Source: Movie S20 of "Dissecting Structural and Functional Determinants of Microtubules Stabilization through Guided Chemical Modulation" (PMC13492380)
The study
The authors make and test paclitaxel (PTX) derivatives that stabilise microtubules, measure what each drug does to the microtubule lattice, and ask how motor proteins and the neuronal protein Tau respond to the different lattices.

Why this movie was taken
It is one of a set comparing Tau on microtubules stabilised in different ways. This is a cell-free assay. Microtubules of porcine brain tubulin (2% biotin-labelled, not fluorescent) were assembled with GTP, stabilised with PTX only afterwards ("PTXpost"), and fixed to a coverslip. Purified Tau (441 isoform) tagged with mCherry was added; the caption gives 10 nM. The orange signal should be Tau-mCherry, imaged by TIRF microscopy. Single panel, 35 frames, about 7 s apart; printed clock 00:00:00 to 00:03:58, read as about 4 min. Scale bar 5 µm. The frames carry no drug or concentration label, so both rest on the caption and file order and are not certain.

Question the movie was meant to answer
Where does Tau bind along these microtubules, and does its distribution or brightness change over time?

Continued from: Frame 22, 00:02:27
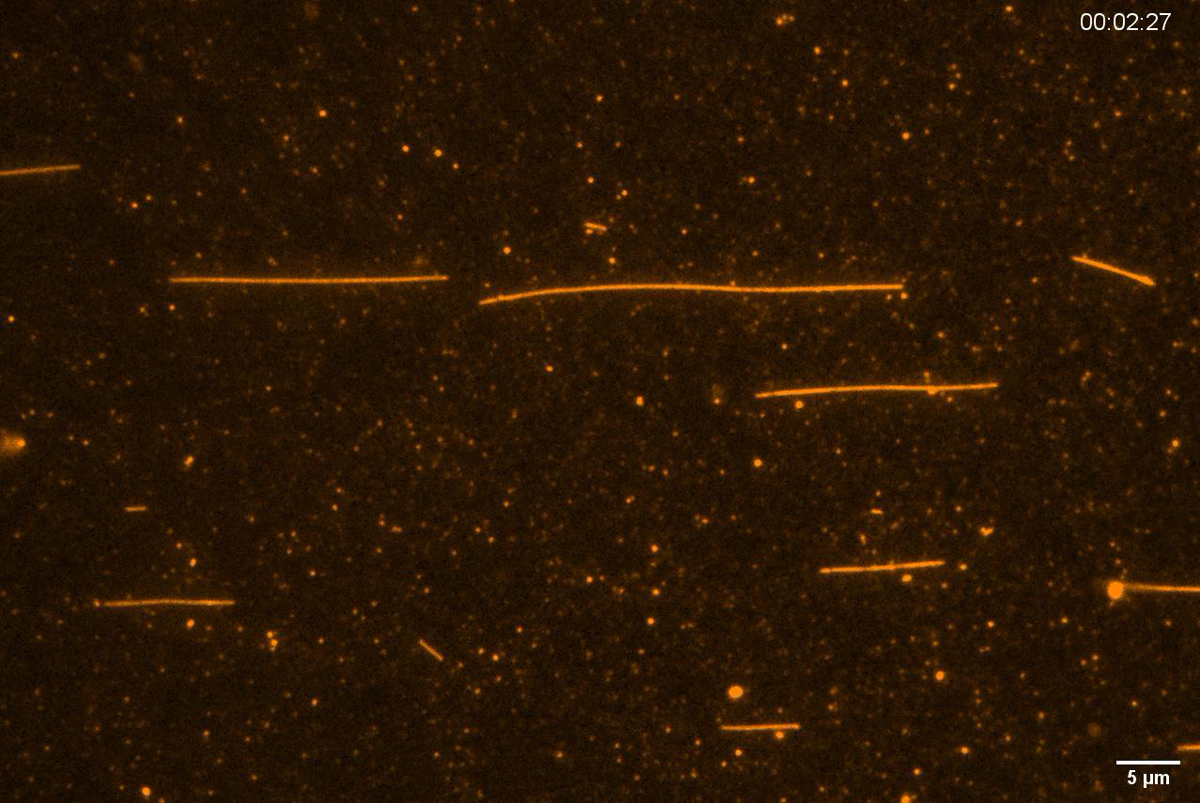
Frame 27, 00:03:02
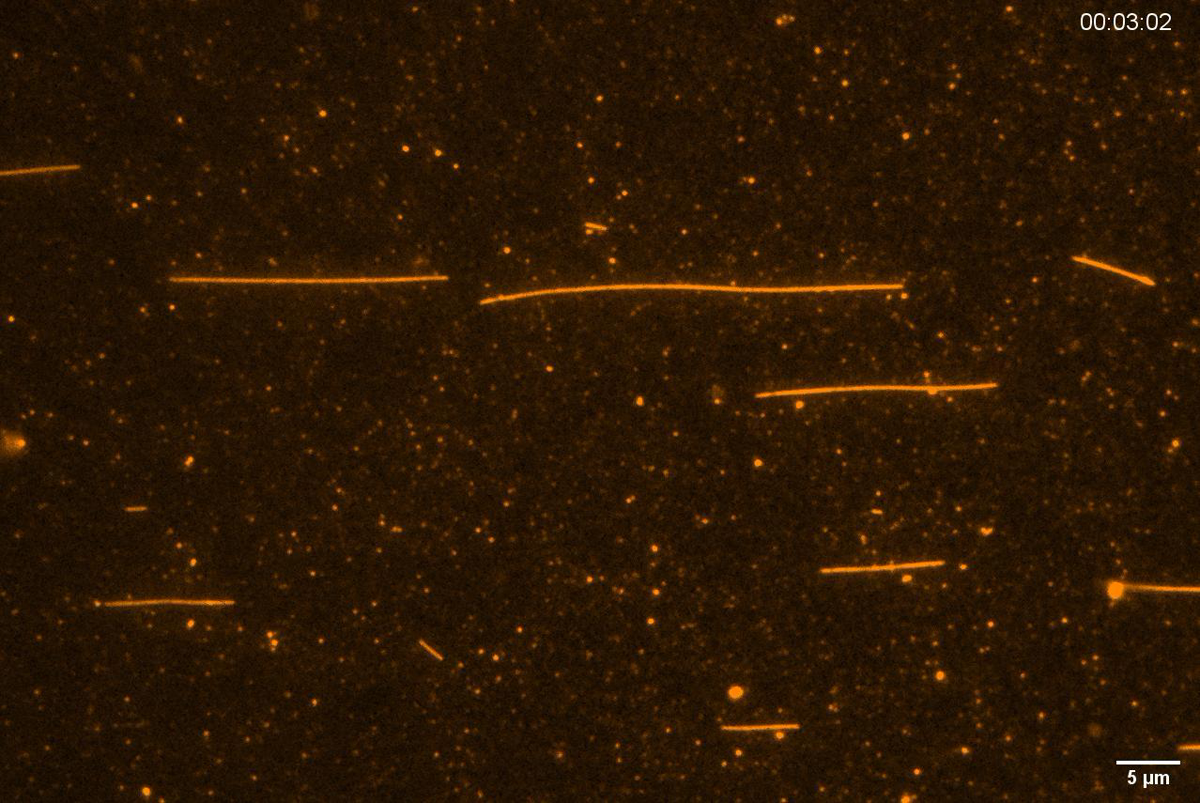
Tau coverage doesn't visibly change over these 35 seconds. Every microtubule stays decorated along its visible length, and no gap reopens. Filament lengths hold to about 0.1 µm, and the 34 µm microtubule keeps its gentle curve between its remaining anchors.

The slight fade I raised in the last note doesn't progress: the 22 µm microtubule varies by only a few per cent, while puncta and background brighten slightly. Bleaching would be expected to keep lowering the signal, so focus or illumination is the likelier cause, although a slow loss balanced by fresh Tau from solution can't be excluded. The rising background also suggests that free or glass-bound Tau is not running out.

Continuous dense coverage has now lasted more than a minute since the patches met. Once joined, they show no tendency to shed Tau or split apart on this timescale.

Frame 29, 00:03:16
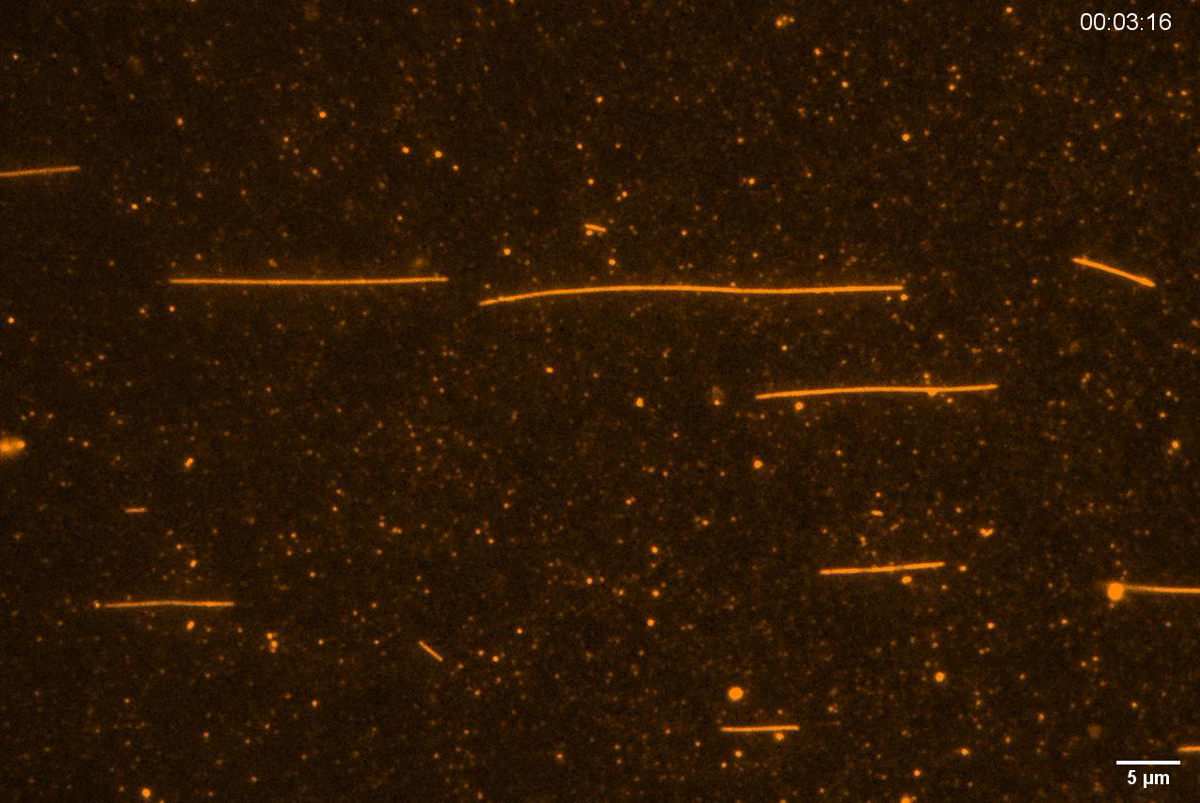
Tau coverage doesn't visibly change over these 14 seconds. Both long microtubules stay decorated from end to end, their formerly sparse interiors remain filled, and the shorter filaments keep their lengths and coverage. The 34 µm microtubule also holds its gentle curve: filaments and glass-bound puncta shift together by roughly 0.1 µm, so this is movement of the field rather than another anchor letting go.

Full coverage has now lasted about a minute and a half, nearly as long as the filling itself took. Tau binding and loss are therefore probably near balance, with no net retreat from the filament ends or opening of internal gaps. The persistence itself says nothing about cooperativity, since independent binding near saturation would look the same; that evidence comes from the moving edges during filling. Without tracking single molecules or washing out free Tau, it also cannot distinguish rapid exchange from long-lived binding.

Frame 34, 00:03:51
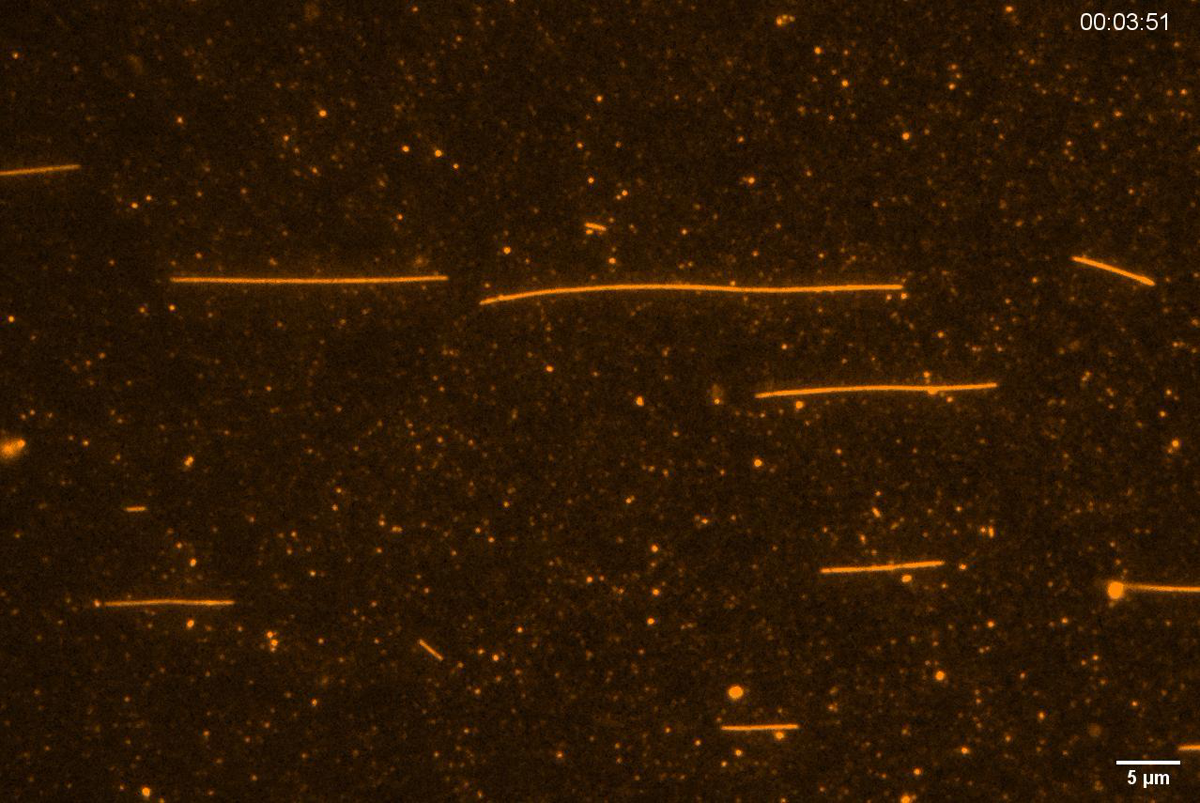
Tau coverage stays at its plateau for another 35 seconds. Every long and short microtubule remains decorated along its visible length, no gaps reopen, and the 34 µm microtubule keeps its curve. The filling that took about 1 minute 45 seconds has thus been followed by two minutes without visible net loading, loss or sorting into patches.

The clearest change is in a Tau-bearing speck about 1 µm long, beside one of the shorter microtubules. It swings from lying nearly parallel to that filament to a steep angle between 03:37 and 03:44, and keeps the new angle at 03:51. It is probably a microtubule fragment held by one or very few biotin anchors, pivoting by thermal motion and then catching the glass again, although a loosely attached Tau aggregate could do the same. A nearby V-shaped cluster also opens into a dot and a short rod at 03:51, as if one of two touching fragments swung round. The longer filaments hold still, as expected with more anchors, so this motion says nothing about Tau altering the lattice.

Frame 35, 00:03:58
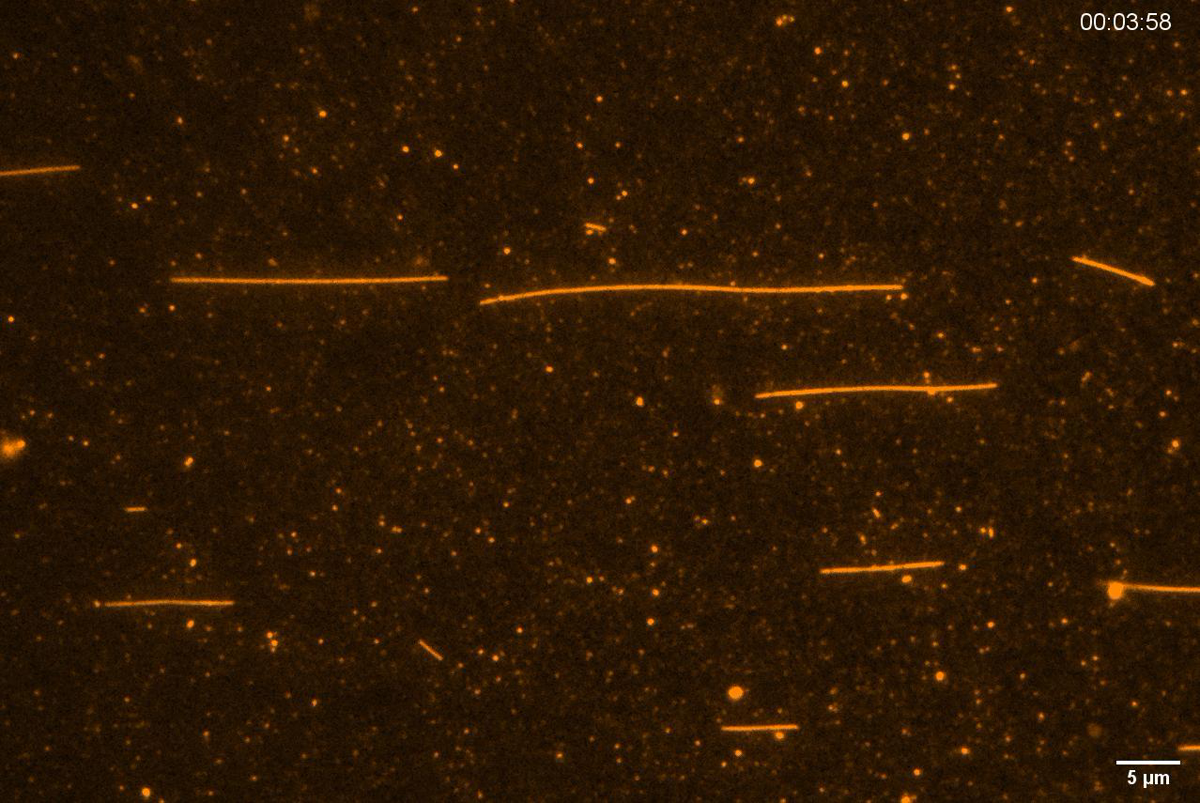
Tau coverage ends the movie at its plateau. Over these last seven seconds every microtubule stays decorated along its visible length, no formerly sparse stretch reopens, and the 34 µm microtubule keeps its curve. The small fragment that pivoted earlier holds its new angle, and the cluster that opened beside it stays open, as expected if both caught the glass again.

A faint extension shows beyond the aggregate on the filament near the field's edge. It has come and gone in earlier frames since that filament shifted, so it is probably the loose filament end moving in and out of the illuminated layer and not new Tau.

Taken together, sparse Tau loaded within about 14 seconds, and dense Tau then spread from patch edges, and from at least one new patch, until the last gap closed near 01:45. No lasting loss or sorting followed for more than two minutes. If the caption is right, paclitaxel added after GTP assembly leaves a lattice on which Tau spreads cooperatively until it covers the visible length, although turnover remains unresolved.

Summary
Tau-mCherry binds along unlabelled, glass-anchored microtubules and makes them visible. At 00:00 it already covers most filaments from end to end. On the two longest (about 22 and 34 µm), dense, sharp-edged Tau patches flank sparse interiors of about 5.5 and 9 µm, and a narrow second gap interrupts the longer one. Sparse Tau in the 22 µm filament's interior rises to about 60% of the dense level by 00:14 and then stays there while the dense edges keep advancing. A new patch appears inside the 34 µm filament's interior by about 00:21 and spreads both ways, much faster on one side. The three sparse stretches close at about 00:56, 01:10 and 01:45. Coverage then stays continuous to 03:58.

A bend in the 34 µm filament flattens gradually by 0.46 µm between 00:21 and 00:56. A small fragment pivots between 03:37 and 03:44. Most fully visible filaments also shorten slowly over the whole movie, by about 0.2–0.5 µm, too gradually to notice between neighbouring frames.

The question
Tau binds along the whole visible length of these microtubules. Its distribution changes until about 01:45, as dense patches grow at their edges and merge; it then holds. Frames 00:00, 00:21, 00:35, 01:03 and 01:45 show the closure; 02:27 and 03:58 show the plateau.

The movie answers this well for distribution. A sparse density that levels off while sharp boundaries travel through it favours cooperative spreading, as reported for Tau envelopes, which grow and shrink only at their boundaries (PMC13128492). Brightness is less certain: background and glass-bound puncta also brighten early, and the 34 µm filament is partly saturated, though the 22 µm one is not. First binding was missed, Tau-free stretches would be invisible, and turnover is unresolved. Only two filaments show moving edges. In the companion listed as 10 nM Tau on PTXpre, the prominent gaps on two of the long filaments stay fixed, but those could be breaks between microtubules. Attribution to paclitaxel added after assembly rests on the file order, and two files listed as Tau companions show live cells instead.

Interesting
Patch edges differ in speed. The 22 µm filament's edges average about 25 and 40 nm per second, while one edge of the new patch covers 2.4 µm in 14 seconds and its other edge barely moves. Microtubule polarity or further patches starting ahead of the fast edge could explain this. Confidence is moderate for the speeds, low for the cause; polarity-marked microtubules and faster imaging would test it.

The bend flattens while the sparse stretch beside it closes, and stops when it has closed. Tau compacts paclitaxel-expanded lattices in other work (PMC13619133), and shortening of about 0.1 µm would suffice. But nothing moved as the last stretch closed, and successive anchor releases are an alternative. Confidence is low; labelled tubulin with internal marks would distinguish them.

Filaments lose a few tenths of a micrometre while distances between puncta hold, so the loss is not a change of scale. It continues after the gaps close and scales weakly with length, which favours tubulin or Tau loss at ends over lattice compaction. Confidence is low to moderate; labelled microtubules with and without Tau, and with paclitaxel kept in the buffer, would test it.

